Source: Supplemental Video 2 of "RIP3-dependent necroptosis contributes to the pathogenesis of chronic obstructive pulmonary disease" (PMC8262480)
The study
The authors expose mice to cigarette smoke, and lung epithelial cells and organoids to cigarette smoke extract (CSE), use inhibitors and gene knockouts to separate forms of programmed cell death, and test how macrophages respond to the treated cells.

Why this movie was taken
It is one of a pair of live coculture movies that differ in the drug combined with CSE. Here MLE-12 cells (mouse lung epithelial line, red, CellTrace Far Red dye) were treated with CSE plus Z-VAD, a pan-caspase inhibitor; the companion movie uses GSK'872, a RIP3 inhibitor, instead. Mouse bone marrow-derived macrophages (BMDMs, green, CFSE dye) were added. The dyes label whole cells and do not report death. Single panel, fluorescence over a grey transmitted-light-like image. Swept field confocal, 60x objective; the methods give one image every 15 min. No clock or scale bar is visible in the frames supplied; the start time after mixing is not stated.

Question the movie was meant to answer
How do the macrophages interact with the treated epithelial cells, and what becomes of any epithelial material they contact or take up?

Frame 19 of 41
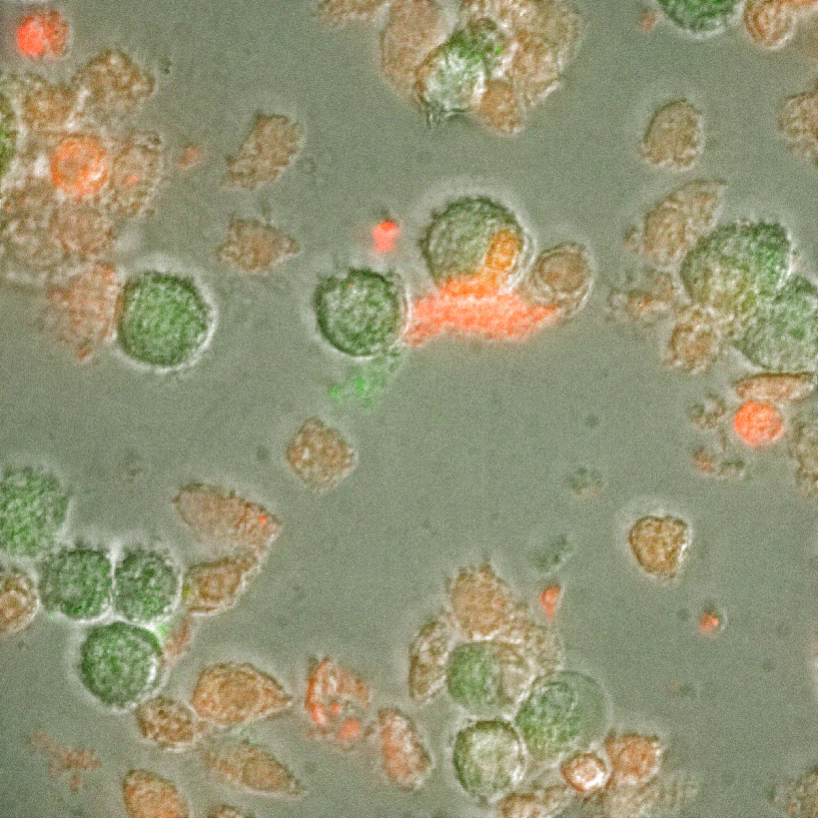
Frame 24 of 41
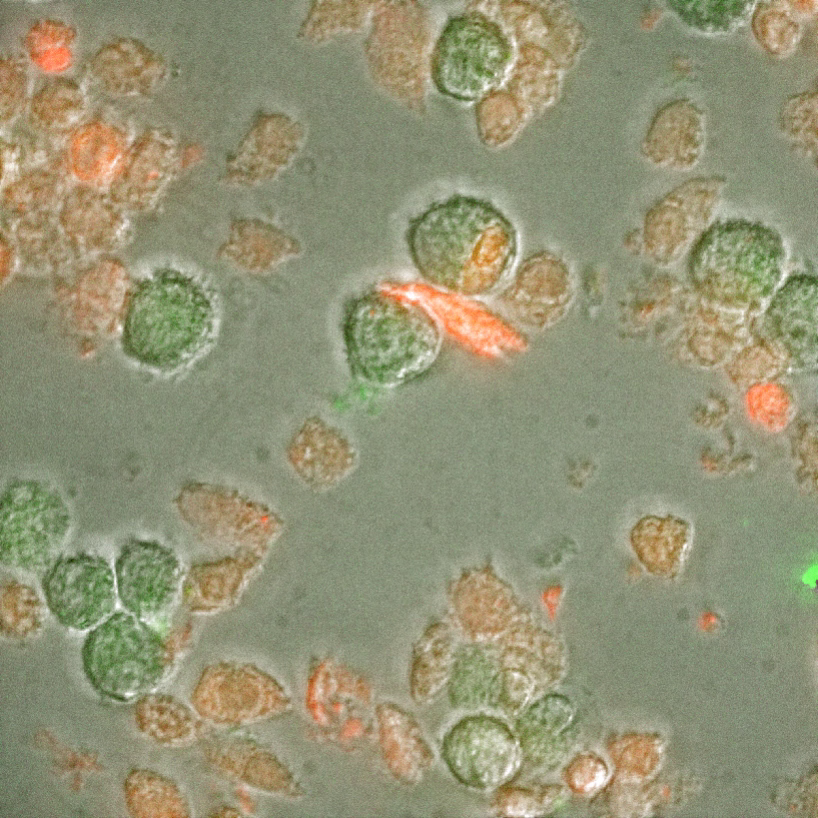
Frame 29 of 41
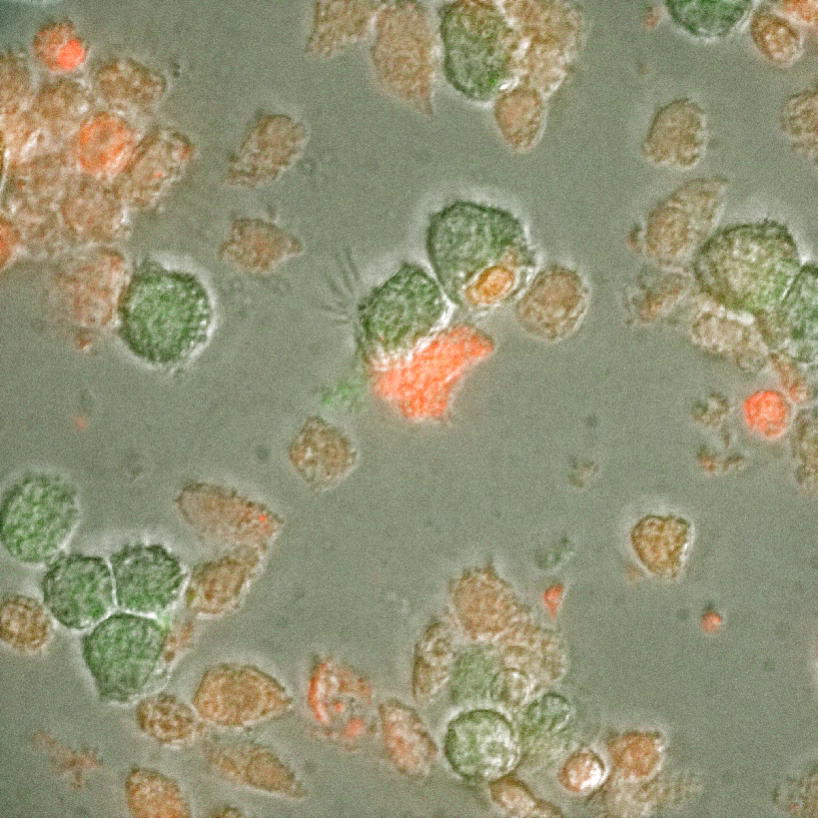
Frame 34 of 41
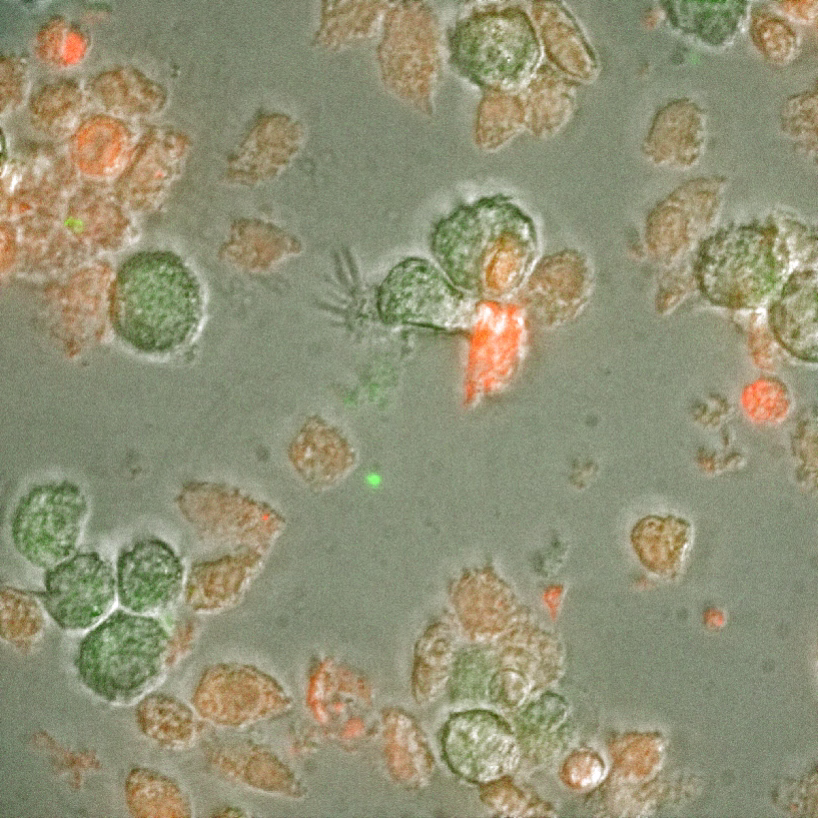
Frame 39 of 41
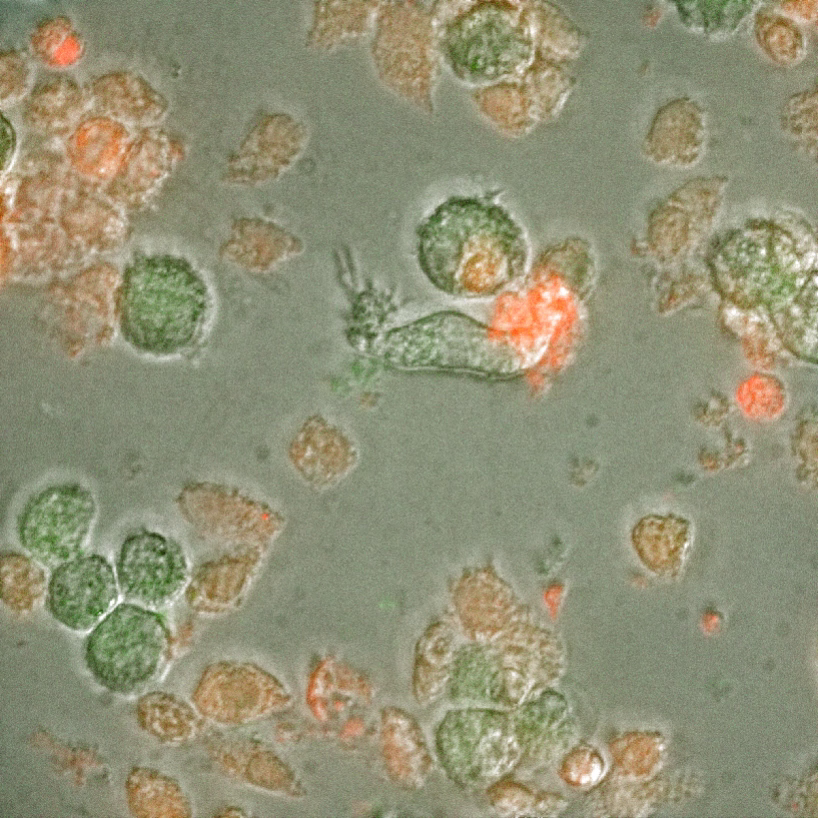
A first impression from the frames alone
Macrophage deterioration is concentrated in one cluster and appears one cell after another. Seen: the right-hand macrophage of this cluster balloons at about frames 17-20 and leaves a still body inside a faint outline. The macrophage above it loses its crisp border by about frames 19-24. The lower one turns smooth and pale and swells at about frames 36-41. The lower-left rosette, the isolated left macrophage and the central pair keep crisp borders. Inference: neighbours may share a local cause, such as contents released from the first lysed cell, contact with dying epithelium or carried-over CSE, or death may pass from cell to cell. Three cells in one cluster could also be chance.

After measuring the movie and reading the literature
Three touching macrophages swell; separated ones burst too
In one field, 3 of 14 macrophages, all touching, swelled or went still, but in the paper's other movie 4 of 5 burst the same way while not touching each other, so contact is not needed and spread from cell to cell is not shown.

Three of fourteen scored macrophages deteriorate in this movie, and all three touch. The right one balloons at frames 14-20 and leaves a still body in a faint ring. The upper one loses its border at frames 19-23. By a motion index both freeze at frames 22-24, whichever window is used. The lower one turns refractile at frames 17-19 but swells and fades only at frames 37-41, and has not frozen when the movie ends. So the order is two nearly together and a third nearly four hours later. The other eleven keep moving, including the touching rosette.

The closeness of the three has p = 0.0027 if one asks for the tightest trio, but 0.011-0.024 if any touching trio would have caught the eye. It is one field, chosen after the fact, and closeness cannot tell spread from a shared local cause.

The companion movie, with a RIP3 inhibitor instead of Z-VAD, argues against a contact rule. Four of five initially active macrophages balloon and freeze there: one at frame 16, three at about frames 30-36, 155-369 px apart. One, at top left, touches no macrophage. Against too simple a reading: two of the four touched in frames 1-2, one object may be two cells, and two more green objects were too inactive to count. A soluble local signal is not excluded.

I favour ordinary lytic-type death of stressed macrophages from conditions common to both arms. Light, residual smoke extract and dying epithelium are candidates and none is tested. Dye brightness does not pick out the dying trio, and macrophages in other epithelial clumps or with red inclusions survive, so neither dye dose alone nor epithelial contact alone is enough. Even 'death' is inferred, as no viability dye was used.

Figure 5, Supplemental Figure 3 and the Figure 7 scheme report no macrophage viability, nor do the text passages read. The paper uses the films to compare digestion of targets. Macrophage loss in both films could affect that comparison; this is my inference. Contact spread of ferroptosis and Z-VAD-promoted necroptosis of LPS-treated BMDMs are already in print. What remains is a caution about two films, not evidence for death passing between macrophages. A viability dye, unlit fields, macrophage-alone wells and many fields would decide.

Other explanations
Probabilities overlap where causes can act together.
1. Spread from the first lysed macrophage, 0.15. For: 3 of 3 affected cells touch; the lower cell turns refractile at frames 17-19 as the right one balloons. In the companion, upper-right and central macrophages touch in frames 1-2, and the left-centre cell's ghost ring reaches close to the central cell at frames 31-34, so soluble or ring contact is not excluded there. Against: right and upper freeze together; the lower cell stays active about 4 h more; the top-left companion cell had no touching neighbour; the central companion cell ruptures 15-20 frames after its former neighbour. The test needed, contact against death time over many fields, cannot be run.
2. Local toxic contact with dying epithelium or its uptake, 0.25. For: the trio sits in a mass of treated epithelium; the right cell overlaps a red cell at frames 8-15. Against: macrophages in the top and right-edge epithelial clumps, and the one with a red inclusion, keep moving, as does the companion's arrowed macrophage with red specks.
3. Light damage as sole cause, 0.2. For: both arms. Against: uneven within a field, no link with dye brightness; no dark control.
4. Macrophage necroptosis through carried-over Z-VAD, 0.08. For: Z-VAD with LPS kills BMDMs. Against: 4 of 5 in the GSK'872 movie against 3 of 14 here; carry-over unknown.
5. Focus, drift or bleaching artefact, below 0.03.

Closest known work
Nearest opened, PMC11947162 (passages): ferroptosis spreads between touching cells, with ballooning. Same: lytic-looking loss among touching cells. Differs: light-triggered GPX4 loss with proof of spread; here no probe, no proof.
PMC6687755 (opened, passages): Z-VAD at 20-80 uM promotes LPS-induced, NO-dependent BMDM necroptosis. Same: BMDMs and Z-VAD. Differs: LPS given, no smoke, no epithelium, no spatial pattern.
Abstract openings only: PMC10196003, ferroptotic alveolar macrophages in COPD, no live coculture seen; PMC5319838, serial macrophage killing driven by M. tuberculosis growth; PMC11567556, phototoxicity in live organoid imaging. Title and references only: PMC12916272, vesicles spreading gasdermin pores.
Left as new: only that macrophages fed smoke-killed epithelium deteriorate in these two particular films, unremarked by the authors. Macrophage death and contact spread are known in other settings.

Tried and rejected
Contact as a requirement: rejected on the companion's top-left cell. Wording that no companion macrophages ever touch: corrected, two touch in frames 1-2, and the upper-right object has two lobes and may be two cells. Z-VAD-specific death: not supported. Brightest-dyed cells die first: not supported in the main movie. Permutation p of 0.0027: weakened to 0.011-0.024 by a fairer null. Companion permutation (p = 0.20) has only 5 arrangements and cannot exclude clustering. Freeze criterion: fails for the lower cell, and dates the companion's upper-right cell at frame 37 because of late disturbance at frames 35-36, though rupture is visible between frames 15 and 16. Two companion green objects left out of the 4 of 5: the bottom one is still from about frame 3 but shifts at frames 31-34, and the green-yellow one fades and freezes by about frame 13; counting them would change the fraction. A shared disturbance at frames 30-36 in the companion is left open: no whole-frame shift, but the two still objects moved then. Focus and drift: rejected.

